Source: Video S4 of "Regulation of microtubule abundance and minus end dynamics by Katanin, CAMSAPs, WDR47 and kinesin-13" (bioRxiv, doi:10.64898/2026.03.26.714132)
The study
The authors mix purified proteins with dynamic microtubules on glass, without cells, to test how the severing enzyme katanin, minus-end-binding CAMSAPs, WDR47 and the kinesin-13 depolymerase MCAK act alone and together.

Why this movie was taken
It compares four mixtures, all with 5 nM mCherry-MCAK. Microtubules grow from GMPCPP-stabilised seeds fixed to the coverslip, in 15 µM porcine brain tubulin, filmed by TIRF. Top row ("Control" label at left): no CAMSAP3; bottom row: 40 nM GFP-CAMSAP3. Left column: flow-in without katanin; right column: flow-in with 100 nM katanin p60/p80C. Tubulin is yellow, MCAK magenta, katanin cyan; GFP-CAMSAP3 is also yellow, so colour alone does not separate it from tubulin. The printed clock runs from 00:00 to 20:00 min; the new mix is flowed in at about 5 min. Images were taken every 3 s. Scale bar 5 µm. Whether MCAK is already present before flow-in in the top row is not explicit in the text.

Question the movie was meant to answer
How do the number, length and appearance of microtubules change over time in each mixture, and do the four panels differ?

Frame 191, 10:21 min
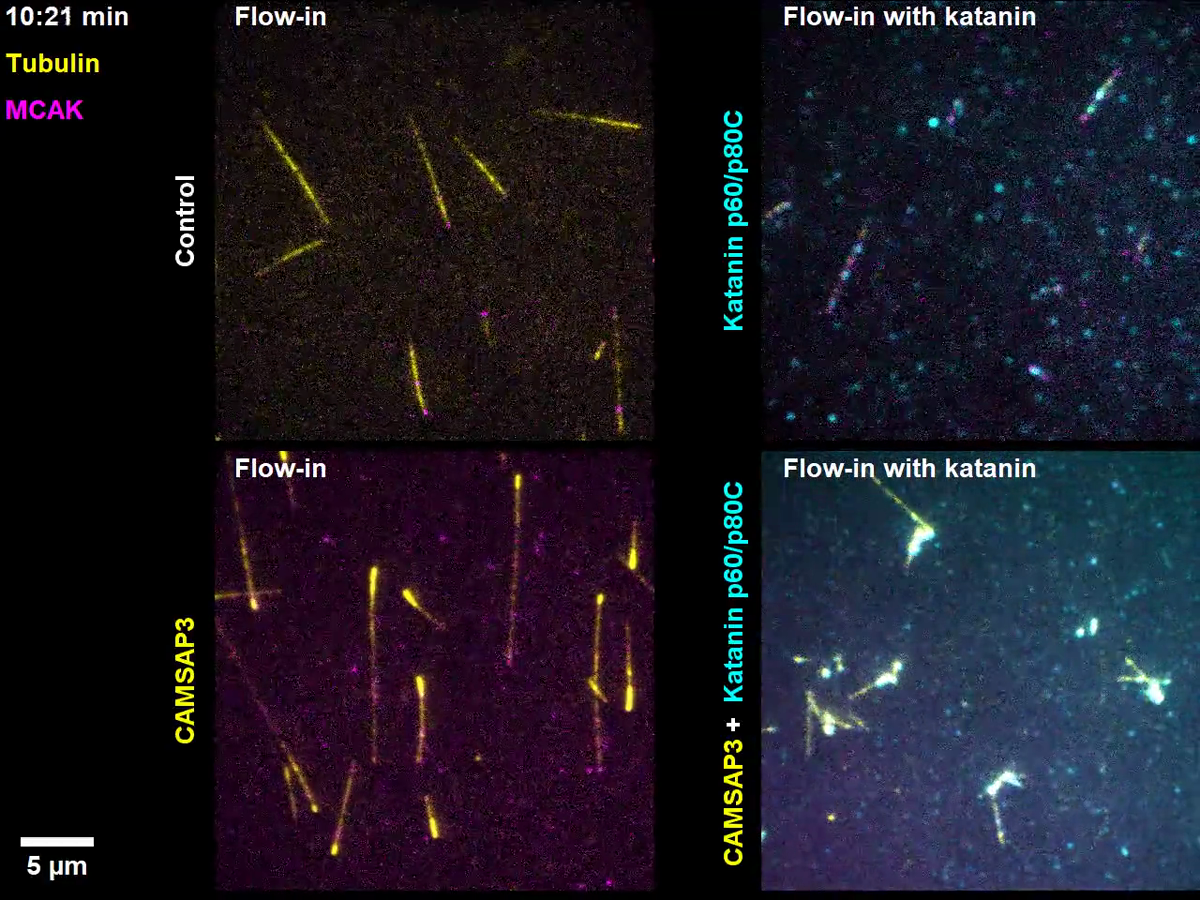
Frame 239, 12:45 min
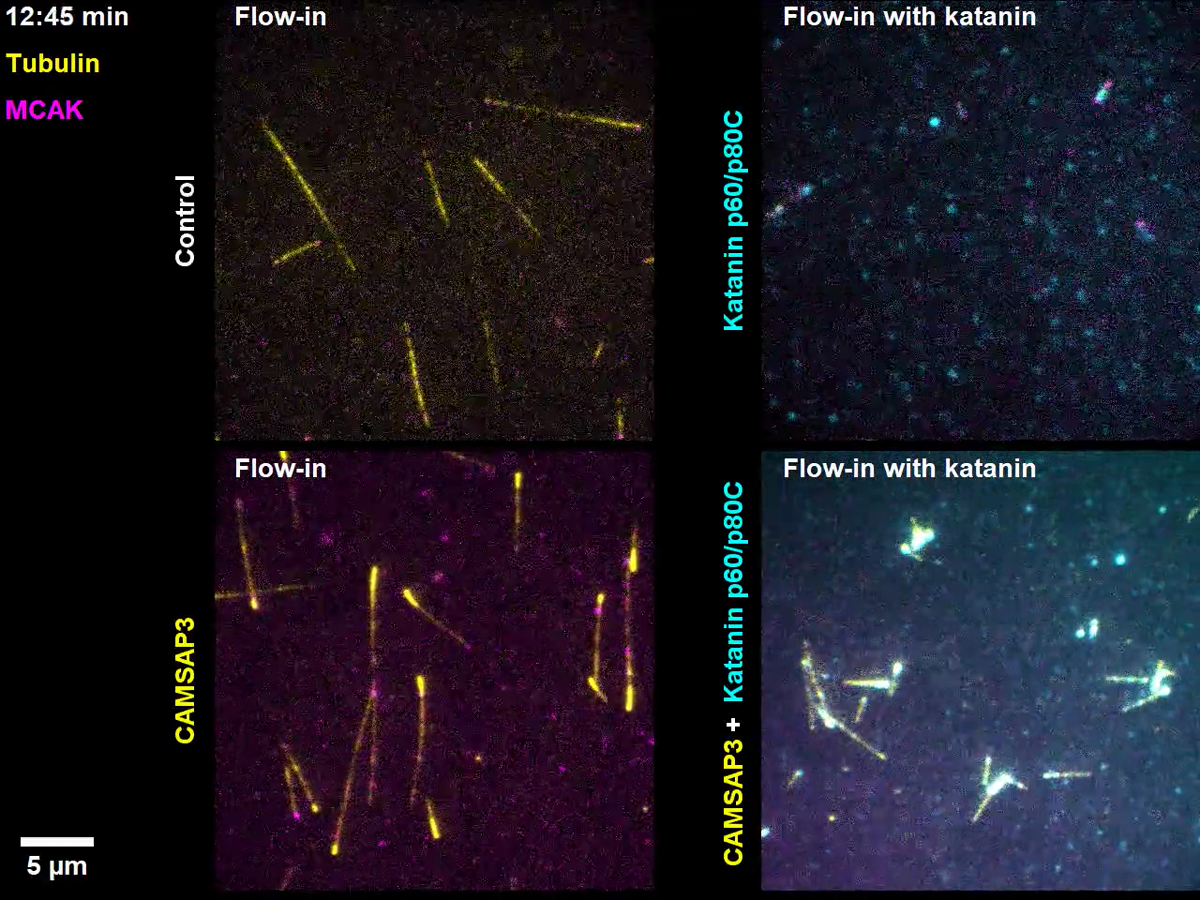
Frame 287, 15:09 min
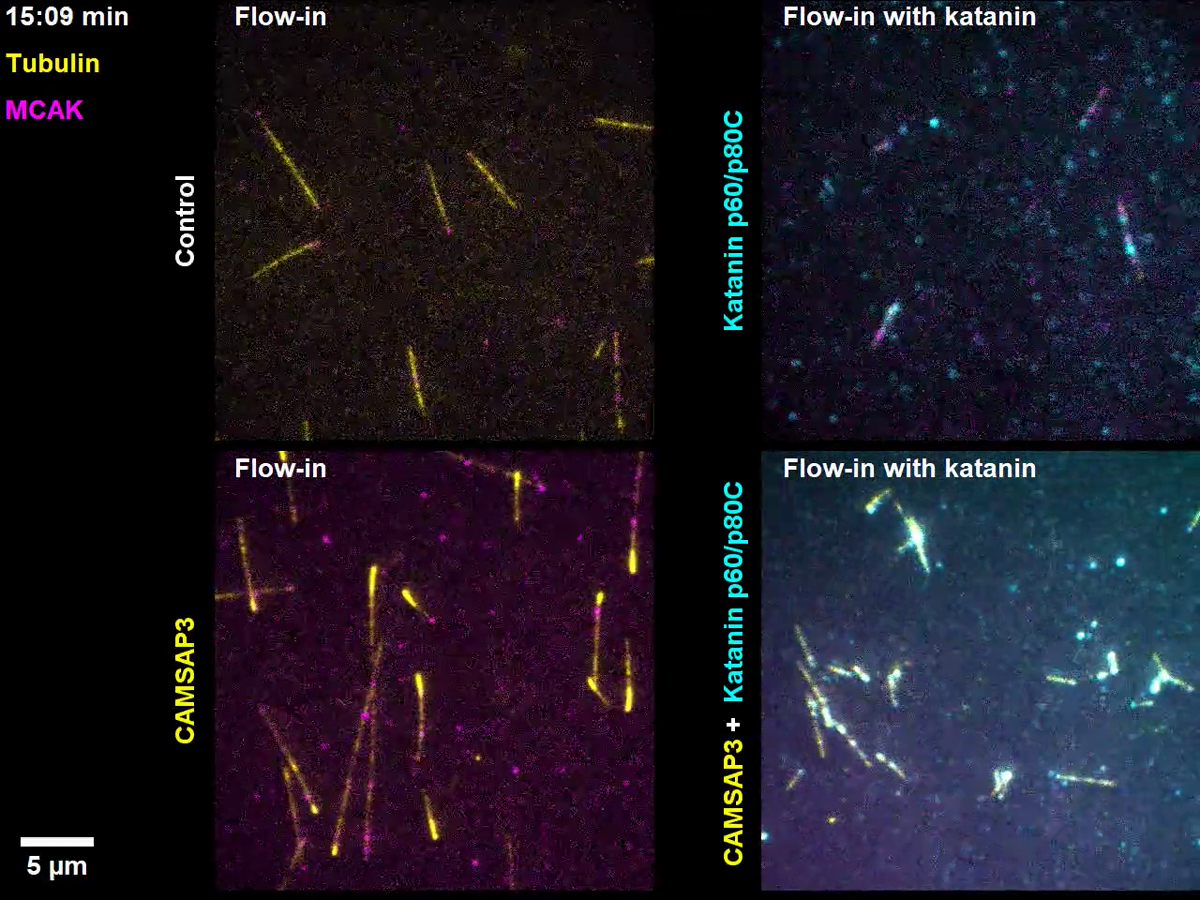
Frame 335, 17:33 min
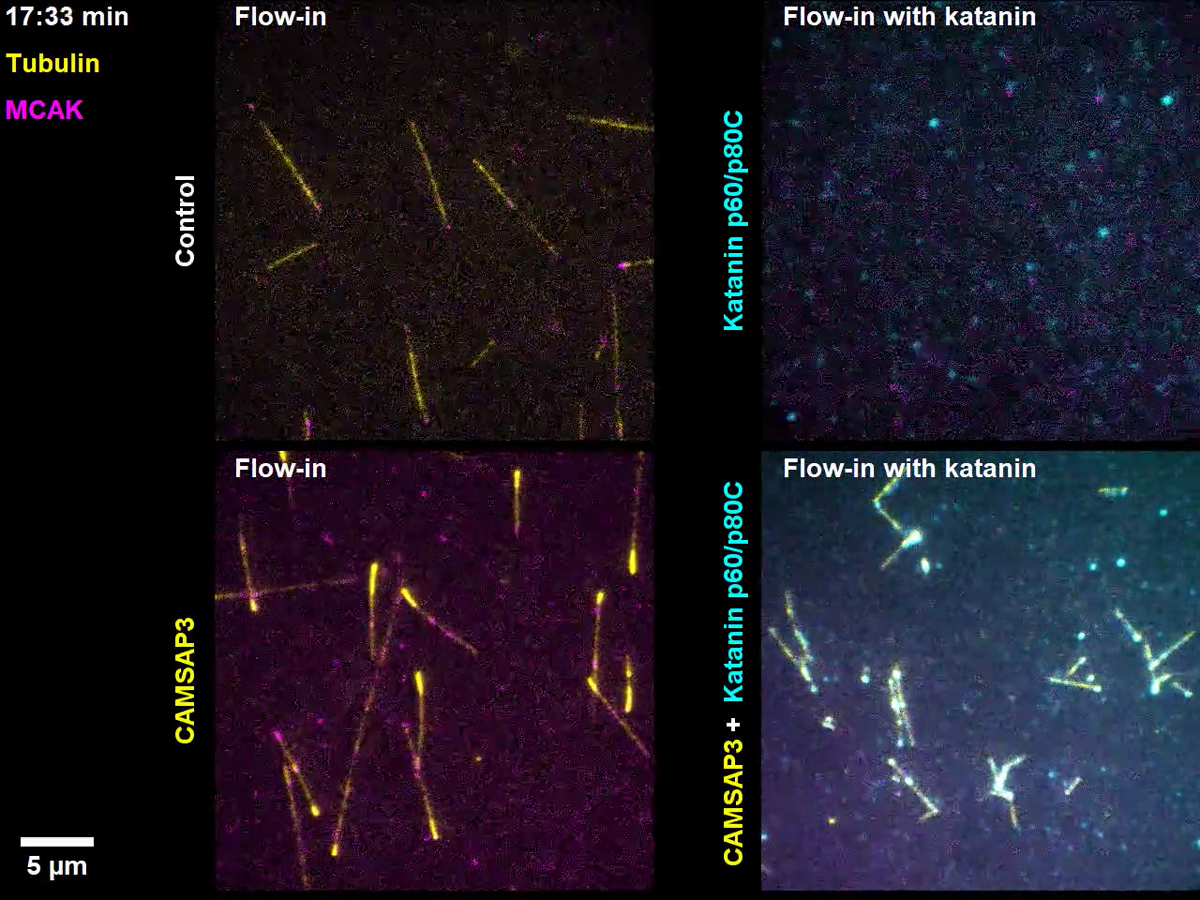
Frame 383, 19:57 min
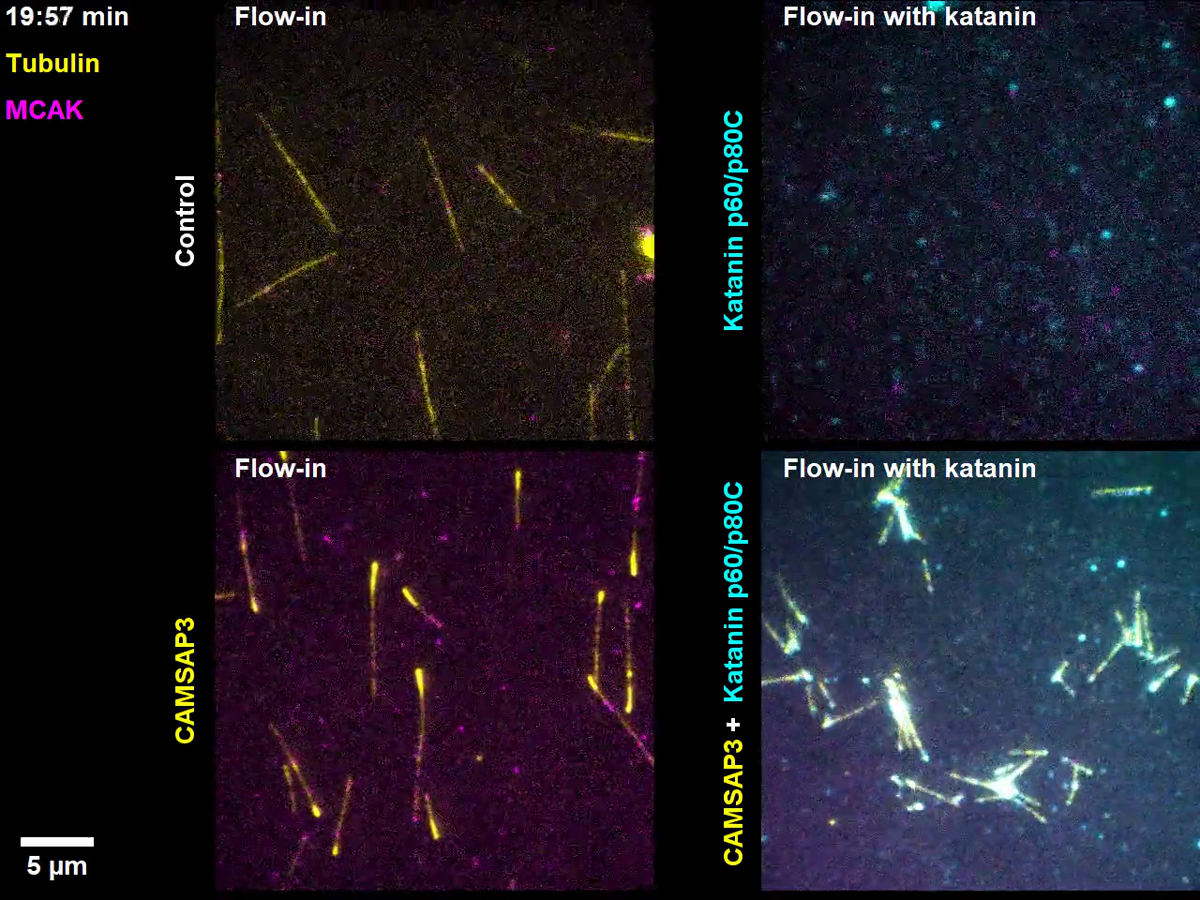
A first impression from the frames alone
A cut fragment, probably without a seed, collapses partway and regrows, so a CAMSAP3-decorated stretch may act as a substitute seed. Frames: this arm grew sideways from the lower cluster from about 10:39 and was separated at 12:15. The free piece reaches about 5 µm at 13:57, is about 2 µm at 14:30, and is back to 4-5 µm by 15:36. By 16:09 it is lost apart from a small piece. During the cycle its cluster-facing end stays bright and nearly fixed, after an apparent shift of about 1 µm away from the cluster between 12:45 and 13:24. Established knowledge: a GDP-lattice fragment without a stable seed normally shrinks to nothing once it collapses. Inference: because the arm grew after flow-in, it probably holds no GMPCPP seed. CAMSAP3, perhaps with katanin-driven lattice renewal, then stopped the shrinkage and allowed rescue. The shift may be the new minus end shrinking briefly before it is capped. The later loss suggests this protection is temporary.

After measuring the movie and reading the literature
One cut microtubule piece collapses partway, then regrows
In one movie, one piece of microtubule that katanin cut loose from its cluster shrank partway to a bright spot and grew again, and a stub left after a second collapse also lengthened, while two neighbouring arms that collapsed in the same mixture disappeared.

A microtubule cut away from its stable seed should normally vanish once its growing end collapses. In the mixture of CAMSAP3, katanin and the depolymerase MCAK, one piece did not. Of three arms followed through a clear collapse, this one was rescued and two were lost, so rescue here is an event, not a rule.

The arm grew from the lower cluster after about frame 187, over ground that held no microtubule. Katanin cut it at frame 229. The new minus end stayed put for 17 frames, then lost about 1 µm in one step, ending at a bright spot. The plus end grew at 2.18 µm/min, lost 3.1 µm at frames 270-272, paused at a spot visible beforehand, and regrew at 2.22 µm/min. The same lattice is visible throughout, so another piece did not take its place.

The account continues past the reader's end point. At frames 297-300 both ends were lost, leaving a 0.6 µm remnant, which lengthened from about frame 306 to about 2 µm. A short extra piece bundled there cannot be ruled out.

The cause is untested. Tubulin and CAMSAP3 share a colour, seeds have none of their own, and I followed no cut, seedless piece in a mixture lacking CAMSAP3 or katanin. Absence of a seed rests on where and when the arm grew. The first stop lies in the brightest tenth of the lattice, but two other peaks were passed, one of them stronger in the tubulin/CAMSAP3 colour. That speaks against a simple rule that more CAMSAP3 stops collapse; katanin repair or chance would fit as well. A field with katanin and MCAK but no CAMSAP3 emptied by about frame 320, which agrees with the paper's own claim of protection but does not explain a single rescue. Another cut piece persisted and regrew. In Video S2, without MCAK, decorated pieces sprout, but no collapse cycle was traced.

The paper already states that CAMSAP stretches act as seeds and that katanin-cut fragments persist and start new growth. For this mixture Fig. 4 shows stills and an abundance curve, with no kymograph. The nearest opened paper reports plus-end rescue from a CAMSAP3-stabilised stretch after the minus-end anchor left. What is left as new is one example in a katanin-cut piece with MCAK present. Counting stops in separate channels would show whether the spots matter.

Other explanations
1. Chance rescue, unrelated to decoration: with one secure stop, at 1 of 3 main peaks met, this is not excluded; about 25%.
2. Rescue at a katanin-made repair patch, CAMSAP3 only holding the minus end: compatible with the pixels and with the slightly higher cyan at the stop spot, but repair was not tested; about 30%.
3. Hidden seed, including a short GMPCPP piece bound alongside: the path was empty before growth; about 7%.
4. A second microtubule bundled with the first and ending at 1089 px: no step down beyond the spot in the frame 270 profile, one frame only; about 5%. For the late remnant a bundled or annealed short piece is possible, since lattice at 1072-1080 px brightened after frame 276; about 20%.
5. Distal part cut off rather than depolymerised: frame 271 shows an intermediate end, which favours depolymerisation, but codec timing leaves about 15%. Regrowth from the cut fragment would still stand.
6. Replacement by another piece: excluded for frames 270-296; unlikely for 297-306 because the bright spot stays in place.

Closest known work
Nearest: PMC10940162 (opened). A figure legend reports the γ-tubulin complex leaving the minus end and the glass, "followed by rescue at the microtubule plus end from CAMSAP3-stabilized stretch". Same: plus-end rescue of a seedless microtubule from a CAMSAP3 stretch in vitro. Left as new: only that one example is seen in a piece cut by katanin with MCAK present, and that its remnant lengthens again.
PMC13229199 (opened): spastin-driven GTP-tubulin repair raises rescue frequency; it reviews the same for katanin and says severing-enzyme repair makes cut plus ends stable enough to regrow. Different: no CAMSAP or kinesin-13.
PMC7280784 (opened): CLASP stalls depolymerisation and promotes repair at damaged lattice; different protein.
PMC9998277 and PMC8490363 (abstracts only): CAMSAP3 lattice preference and minus-end stabilisation; katanin-made seeds stabilised by Camsaps in cilia.
Jiang 2014 and Vemu 2018 are known here only through papers citing them; PMC6510489, tried for Vemu 2018, was not in the open collection.

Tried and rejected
Replacement of one piece by another: rejected frame by frame for the first collapse. Splice or repeated frames: not found at these times. Bundle ending at the first stop: no step in the frame 270 profile. 'Protection failed by 16:09': rejected, the remnant lengthens. 'Bright spots always stop collapse': rejected, two peaks were passed and two arms vanished. 'The stop spot has the most CAMSAP3/tubulin': not supported, a more yellow peak was passed. Automated shrinkage rates in the no-CAMSAP3 panel failed, as background crossed threshold, so no control rate is quoted. Several fixed-line kymographs missed pivoting arms, so the arm count is small and selected by eye.

